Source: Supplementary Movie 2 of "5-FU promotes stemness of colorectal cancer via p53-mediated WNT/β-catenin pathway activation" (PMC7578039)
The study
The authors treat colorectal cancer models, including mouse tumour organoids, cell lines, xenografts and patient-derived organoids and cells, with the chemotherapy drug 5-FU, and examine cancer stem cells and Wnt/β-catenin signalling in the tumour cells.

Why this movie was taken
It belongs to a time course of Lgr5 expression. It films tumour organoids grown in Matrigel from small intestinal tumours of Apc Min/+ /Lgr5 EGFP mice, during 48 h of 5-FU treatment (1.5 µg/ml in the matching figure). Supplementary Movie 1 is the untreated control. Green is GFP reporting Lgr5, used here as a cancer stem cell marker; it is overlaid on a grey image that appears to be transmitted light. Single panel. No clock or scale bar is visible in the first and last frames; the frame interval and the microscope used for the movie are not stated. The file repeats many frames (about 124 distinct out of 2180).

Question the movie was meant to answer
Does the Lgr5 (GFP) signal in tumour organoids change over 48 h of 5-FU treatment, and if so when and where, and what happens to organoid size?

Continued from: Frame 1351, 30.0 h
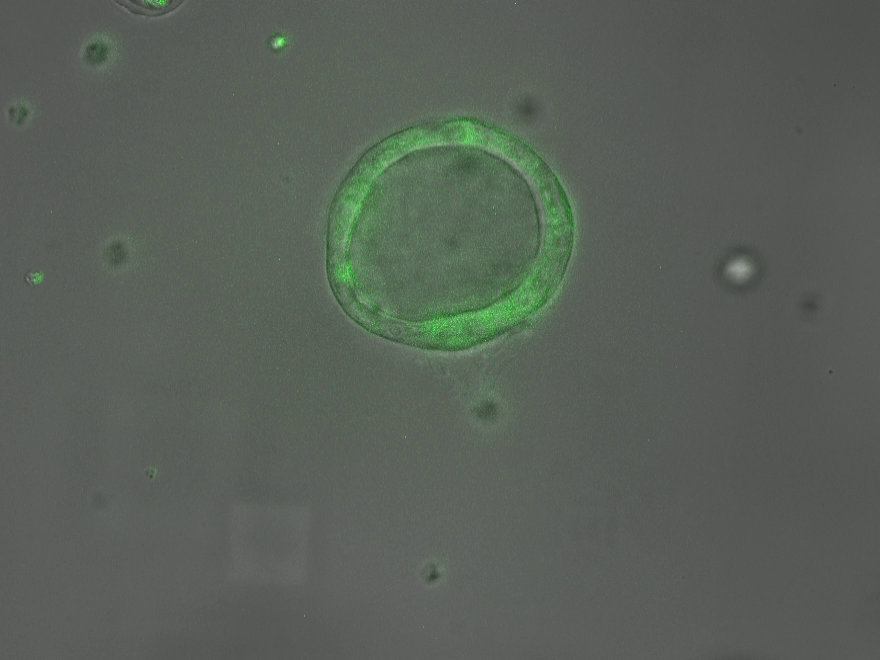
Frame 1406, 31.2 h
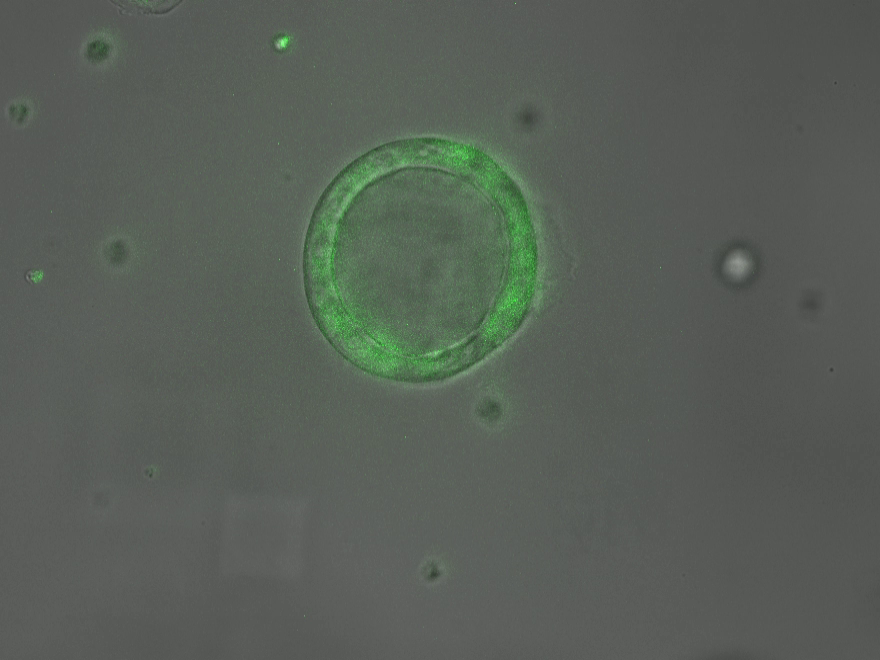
The tumour epithelium keeps turning as one sheet, in the same direction. The Lgr5-high group at the bottom of the ring sweeps up the right flank while the left-flank group descends to the lower left, each covering roughly 50-60° by 31.2 h (the 31.0 h view looks like a repeated image). The thinner stretch of wall between them moves along too, so here thinness does travel with particular cells, unlike at 28.0 h. Wispy strands also shift from below the cyst to its right side, perhaps matrix dragged by the basal surfaces.

The lower-left group looks broader, and an upper-right patch that was not carried from the bottom strengthens. Cells entering the section could explain both, so local Lgr5 induction remains unproven.

The whole cyst also swings down and left by about a sixth of its diameter, rounding up at constant size. After the earlier move up and left, its centre is following a curved path in the gel with the same sense as the wall's rotation, as an unevenly gripping, rolling cyst might. A doubled lumenal edge reappears at the lower left although the cells there have moved on, so an obliquely cut wall now seems likelier than loosening cells. After 31 h of 5-FU, the epithelium is still sealed and motile.

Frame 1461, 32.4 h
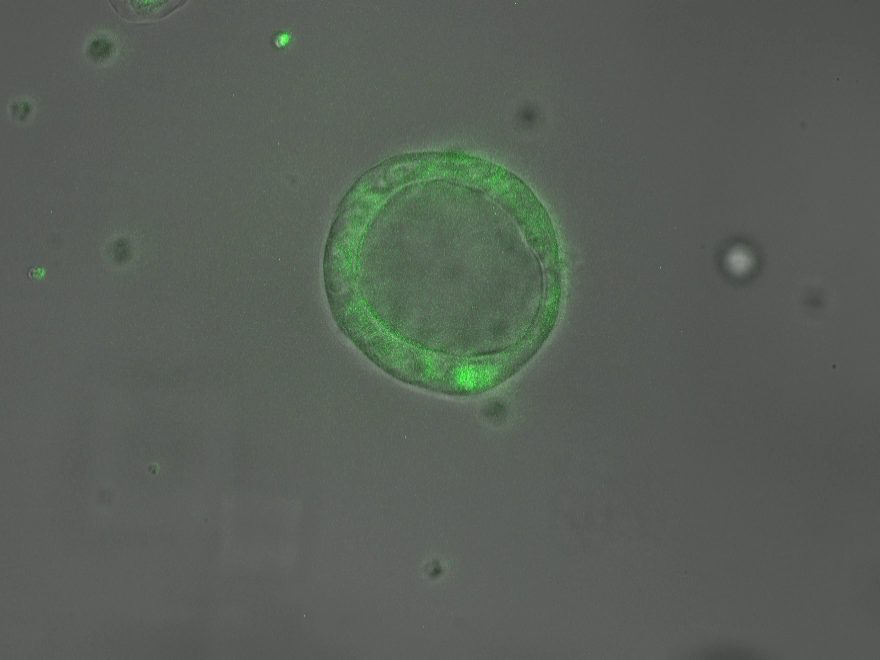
The tumour epithelium now shows a very Lgr5-high group in its wall, probably one or a few cells and the brightest wall patch so far. It begins as the broader lower-left patch, brightens near the bottom at 31.6 h and is compact and intense by 32.0 h. It then travels about 25° toward the right by 32.4 h, with the wall's established rotation, so it belongs to the epithelium and is not debris outside. The thin stretch ahead of it climbs the right flank too, by roughly 50-60° in all.

The rest of the wall and the bodies in the gel do not brighten to match, so exposure is unlikely. The rise takes under an hour, so cells rotating into the section fit better than new GFP synthesis, though local Lgr5 induction or an autofluorescent dying cell remains possible.

The cyst drifts about a tenth of its diameter down and right at constant size. A small ring-like profile in the upper-left wall may be a vacuole or rounding cell, but the seal holds.

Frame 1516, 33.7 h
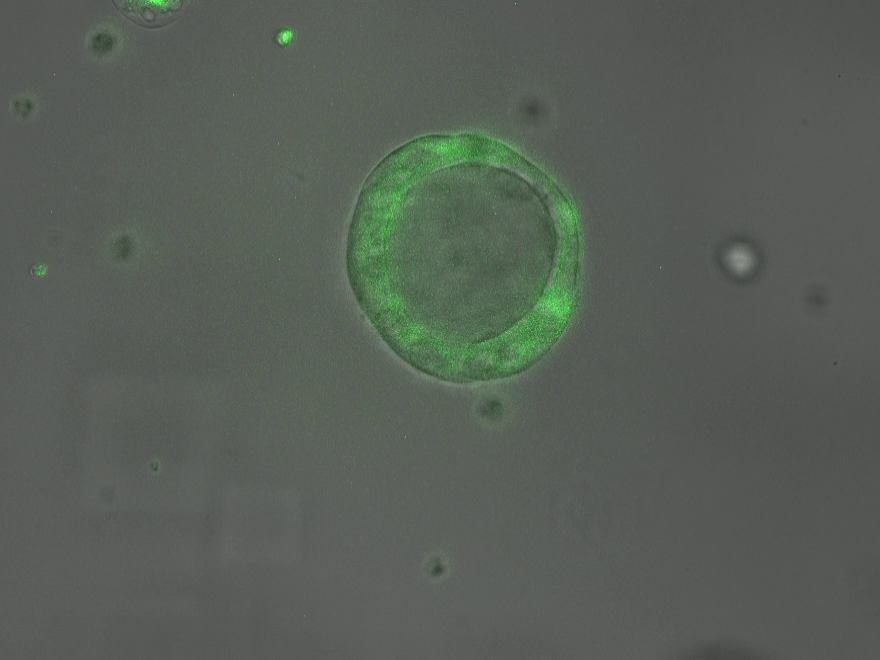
The tumour epithelium keeps turning as one sheet, carrying its brightest Lgr5-high group up the right flank. After no change to 32.6 h, probably a repeated image, that group covers about 45° by 33.7 h, faster toward the end. A fainter group, distinct by 32.8 h, stays about 50° ahead of it, as expected if neighbouring cells keep their places within the sheet. The thin stretch also advances toward the upper right.

The bright group fades and spreads into a broad, thicker sector by 33.7 h. GFP is too stable for that to mean Lgr5 loss, so the group is probably tilting out of section. This supports rotation over rapid induction for its earlier rise, and the lack of a shrunken or expelled cell weakens the dying-cell reading.

The wall turns angular on the right at 33.3 h, perhaps from uneven traction, and the cyst moves up and right by under a tenth of its diameter, unruptured and similar in size. The neighbour's internal signal brightens, but more of it has entered view.

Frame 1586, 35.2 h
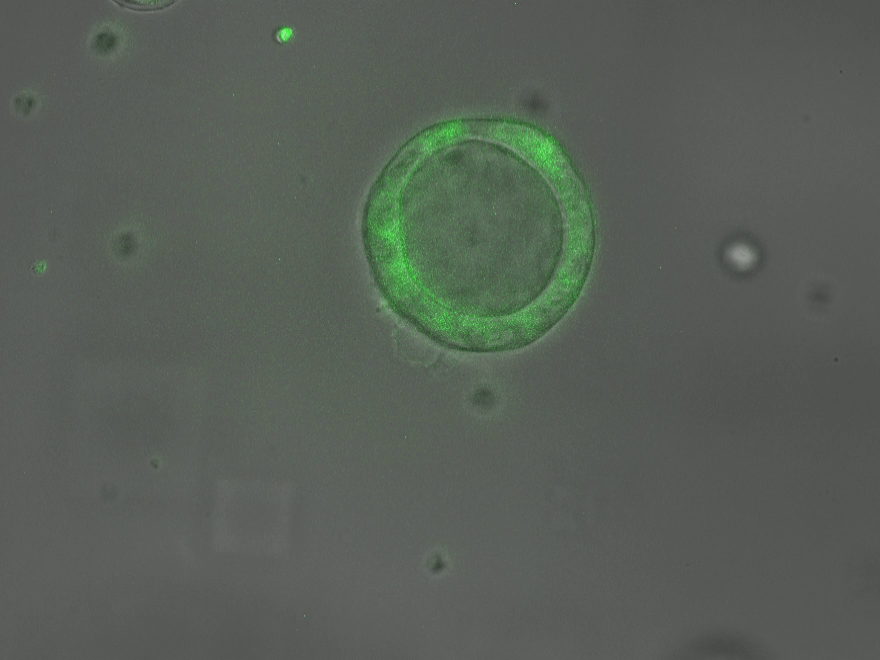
The tumour epithelium keeps turning as a sheet on its upper and right sides, carrying two Lgr5-high groups about 80° by 35.2 h. The leading group passes over the top while the other climbs from the lower right flank to the upper right, still about 50° apart (34.7 h looks like a repeat). The group that faded at 33.7 h is compact and bright again at 35.2 h. That reversal strengthens the tilting explanation and argues against Lgr5 loss and re-induction. Meanwhile, lumen-side GFP on the left flank descends only slightly, so either the rotation axis is tilted or new cells are replacing old ones there.

Lgr5-GFP still rings the wall, but with no clear net rise. Small ring-like profiles at the lower left at 34.4 h are gone by 35.0 h, so there is no spreading damage. The cyst rounds up, perhaps a few percent smaller in section, and moves up and right by about a tenth of its diameter. Wispy strands appear at its lower left, possibly dragged matrix. The seal holds.

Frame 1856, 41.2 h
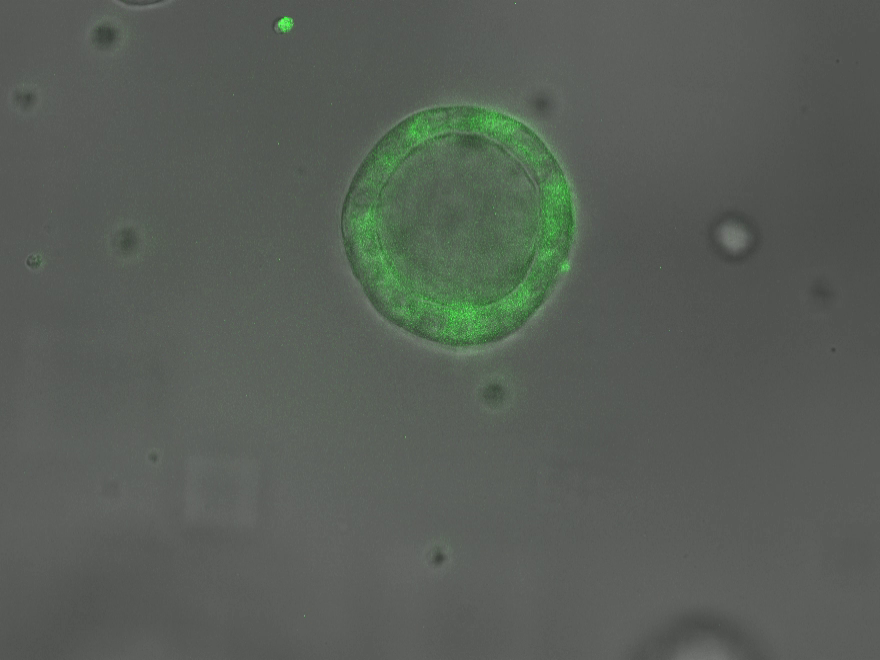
The tumour epithelium stops turning and then reverses. The upper-right Lgr5-high group slows from about 16° per 0.4 h at 35.6 h and comes to rest near the top at 37.2 h. From about 37.6 h the patches move the other way, clockwise as viewed: a new bright group at the upper right slides down the right flank from 38.0 to 39.2 h, and the wall as a whole turns back by roughly 80° by 41.2 h, at about half the earlier speed. The crawling cells have probably repolarised together, though the cause is not visible.

Lgr5-GFP stays around the whole wall throughout, which strengthens the case for a broad rise in Lgr5 since the start. Because the turning and tilting wall keeps bringing different cells into section, a ring that stays positive implies that many cells carry GFP. With no widespread cell loss, induction fits better than selective survival of Lgr5-high cells. Brightness rises little here, however, and the wall also thickens slightly at the top and bottom.

The cyst keeps its size, lumen and seal, so 41 h of 5-FU has caused no collapse. A doubled lumenal edge stays at the upper right from 39.2 h as cells pass, again suggesting an obliquely cut wall. A tiny bright body on the outer right surface, clear by 41.2 h, is probably debris; it does not turn with the wall.

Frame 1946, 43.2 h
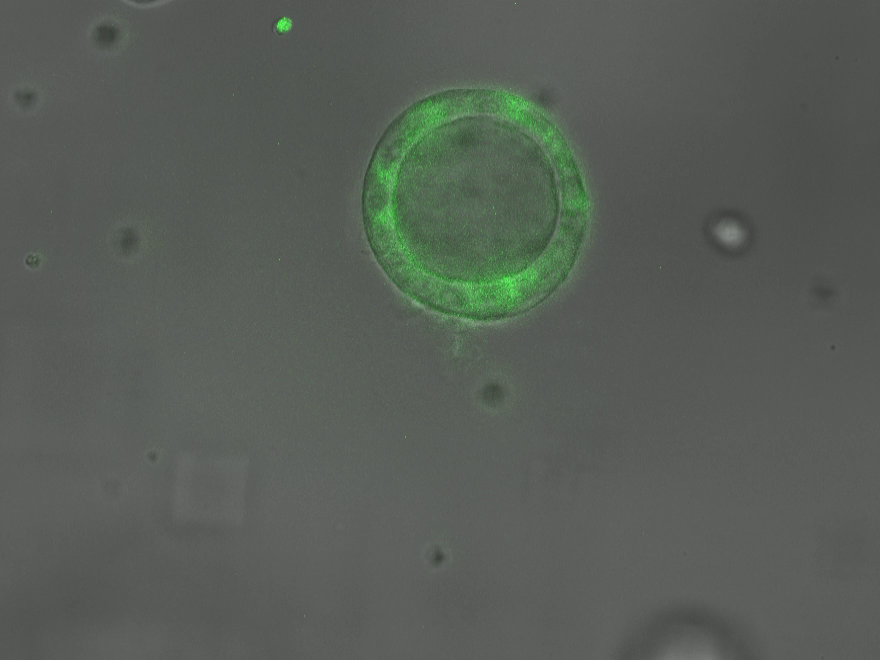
The tumour epithelium is still turning as a sheet in its reversed, clockwise direction. An Lgr5-high group on the right flank slides down to the bottom, about 70° in 2 h and fastest from 42.2 to 42.9 h, while an upper-left group climbs toward the top by roughly 35°. Opposite sides moving in the same sense confirm the reversal: every recording in the interval shows the same direction. The sheet has therefore kept one direction for over 5 h, so the cells are still coordinated although they turn more slowly than at 30-35 h.

The travelling group brightens to 42.6 h, then breaks into smaller patches, so tilt probably sets its intensity. GFP still rings the wall without clear net gain, which fits sustained Lgr5 but not a further rise.

The cyst moves up and right by about a tenth of its diameter, leaving a wispy strand below, perhaps stretched matrix or shed material. Its section is only a few percent smaller and the seal holds. By 43.2 h dim round profiles interrupt GFP in the left wall; these may be vacuoles, rounded cells or Lgr5-low cells, not clear 5-FU damage.

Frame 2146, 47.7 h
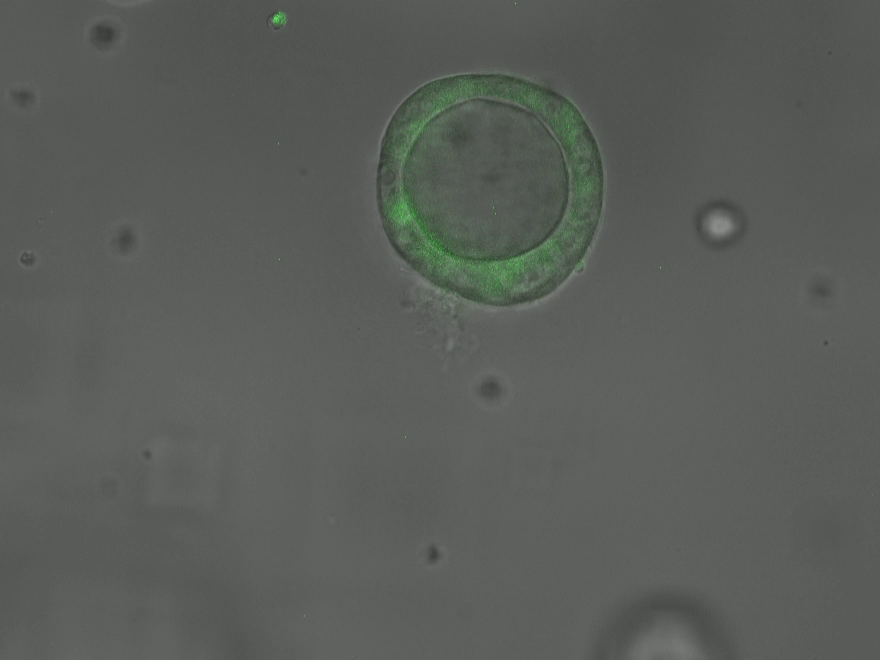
The tumour epithelium stays alive and motile to nearly 48 h of 5-FU, but its rotation loses persistence. The clockwise turn continues to 44.0 h, when the upper-right and bottom Lgr5-high groups each shift about 15-20° in the same sense, and stops by 44.4-44.8 h. The sheet then turns counterclockwise: a strong upper-left group descends that flank by about 45° between 44.8 and 46.0 h. It halts there and drifts back by about 15-25° by 47.2 h. Short, alternating turns in place of hours in one direction suggest weaker agreement among the crawling cells.

Lgr5-GFP on that flank peaks at 46.2-46.9 h, then the whole wall dims by 47.7 h. The distant body outside dims, the haze clears and the untreated control dims at the same time, so recording conditions explain this and not Lgr5 loss. Even so, most of the ring remains above its near-background start, supporting a modest, broad rise.

The cyst and lumen keep their size. Round profiles sharpen in both flanks, perhaps nuclei or vacuoles, without wall breakdown. Strands below fan out and become granular, consistent with pulled matrix or shed material.

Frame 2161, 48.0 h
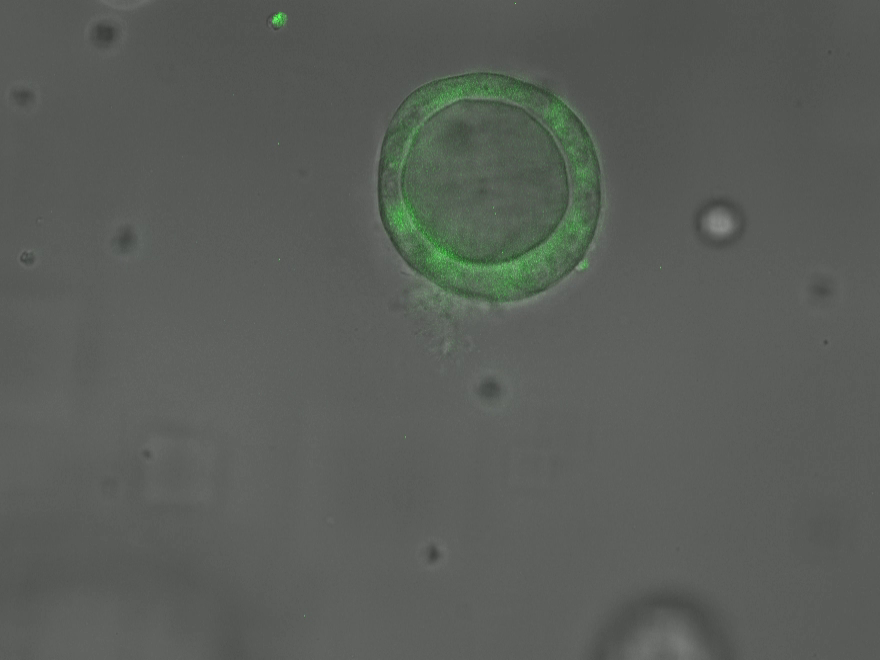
The tumour epithelium ends 48 h of 5-FU intact, with Lgr5-GFP around nearly its whole wall. After no change to 47.9 h, probably a repeated image, the ring brightens at 48.0 h. The small body on the outer right surface and the strands below brighten too, and the untreated control recovers at the same moment, so this last step is in the recording, as was the dip at 47.7 h, and not a burst of Lgr5 expression.

The Lgr5-high groups move only about 5-10°, the left one slightly down and the upper-right one toward the top, a small counterclockwise turn.

The cyst keeps its size, lumen and seal, with no widespread cell loss. Compared with the near-background wall at the start, GFP is now broadly higher, and induction or retention of a high-Wnt state in many cells fits better than expansion of one clone. The untreated control organoid, by contrast, has grown to more than one and a half times its starting diameter and has lost most of its wall GFP by now. That makes it likely that 5-FU held growth without killing this organoid and sustained Lgr5, although each condition is represented by a single main organoid.

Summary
The tumour organoid is a closed epithelium around a fluid-filled lumen. Apc loss is expected to keep β-catenin active, so Lgr5-GFP should report a high-Wnt state. At 0 h the wall was near background; the bright spot on it proved to be outside, probably debris. Faint GFP ringed most of the wall by 9-15 h, stayed around nearly the whole ring from about 20 h and was still positive at 48 h. Sudden dips at 2.8, 11.2, 19.2 and 47.6 h occur at the same times in the untreated control, so they belong to the recording. The epithelium rotated as a sheet and changed direction: clockwise as viewed to about 14 h, counterclockwise from about 16 to 37 h, clockwise again from 37.6 to 44.4 h, then in short alternating turns. Bright groups faded and returned as cells tilted through the section. The outer diameter rose by about 10% by 8-13 h, then returned to its starting value. At 48 h the epithelium was still sealed, without widespread visible death.

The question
Probably yes. Wall Lgr5-GFP rises roughly threefold from its 4-8 h level to a plateau at about 21-47 h. The untreated control rises in step until about 12 h, so the early rise is not specific to 5-FU. The two then part: the control's wall levels off and fades after about 20 h, while this wall keeps brightening and stays bright. The specific effect therefore begins at roughly 12-15 h and is as much sustained Lgr5 as induction. It is wall-wide, with shifting brighter groups. Organoid size shows no lasting change, while the control organoid grows to more than one and a half times its diameter. Several gel bodies and the haze lose signal late while the wall keeps its own, so exposure alone is a poor explanation, but one small gel particle also brightens strongly up to 36-40 h. Focus, wall thickness, autofluorescence and one main organoid per condition limit confidence.

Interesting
First, the epithelium keeps rotating under 5-FU, at about 45° per hour for some 20 h, so its cells retain coordinated motility and adhesion. I am confident of the reversals near 14-16 h and 37 h. After the second the turn is about half as fast, and in the last hours it loses a steady direction, perhaps as drug-stressed cells lose shared polarity. Frequent z-stacks with labelled nuclei, with and without Rac or Arp2/3 inhibition, would test this.

Second, the wall thickens by about a third and the lumen narrows by about an eighth between the first 8 h and 48 h, gradually, while the outer size is kept. Cells arrested by 5-FU may have enlarged, or the lumen may have lost fluid; confidence is moderate because the section shifts. Three-dimensional cell and lumen volumes, EdU labelling and forskolin-driven secretion would help separate these.

Third, the whole cyst moves through the gel. From about 28 to 33 h its centre makes a loop roughly a fifth of its diameter across, in the same sense as the wall's rotation, and it ends about a third of a diameter from its 15.2 h position, away from the body below, with strands left on that side. Rolling with uneven grip on the matrix is possible; shed material trailing behind could also form the strands. Embedded beads, labelled laminin or collagen IV, a death dye and integrin blockade would test this.

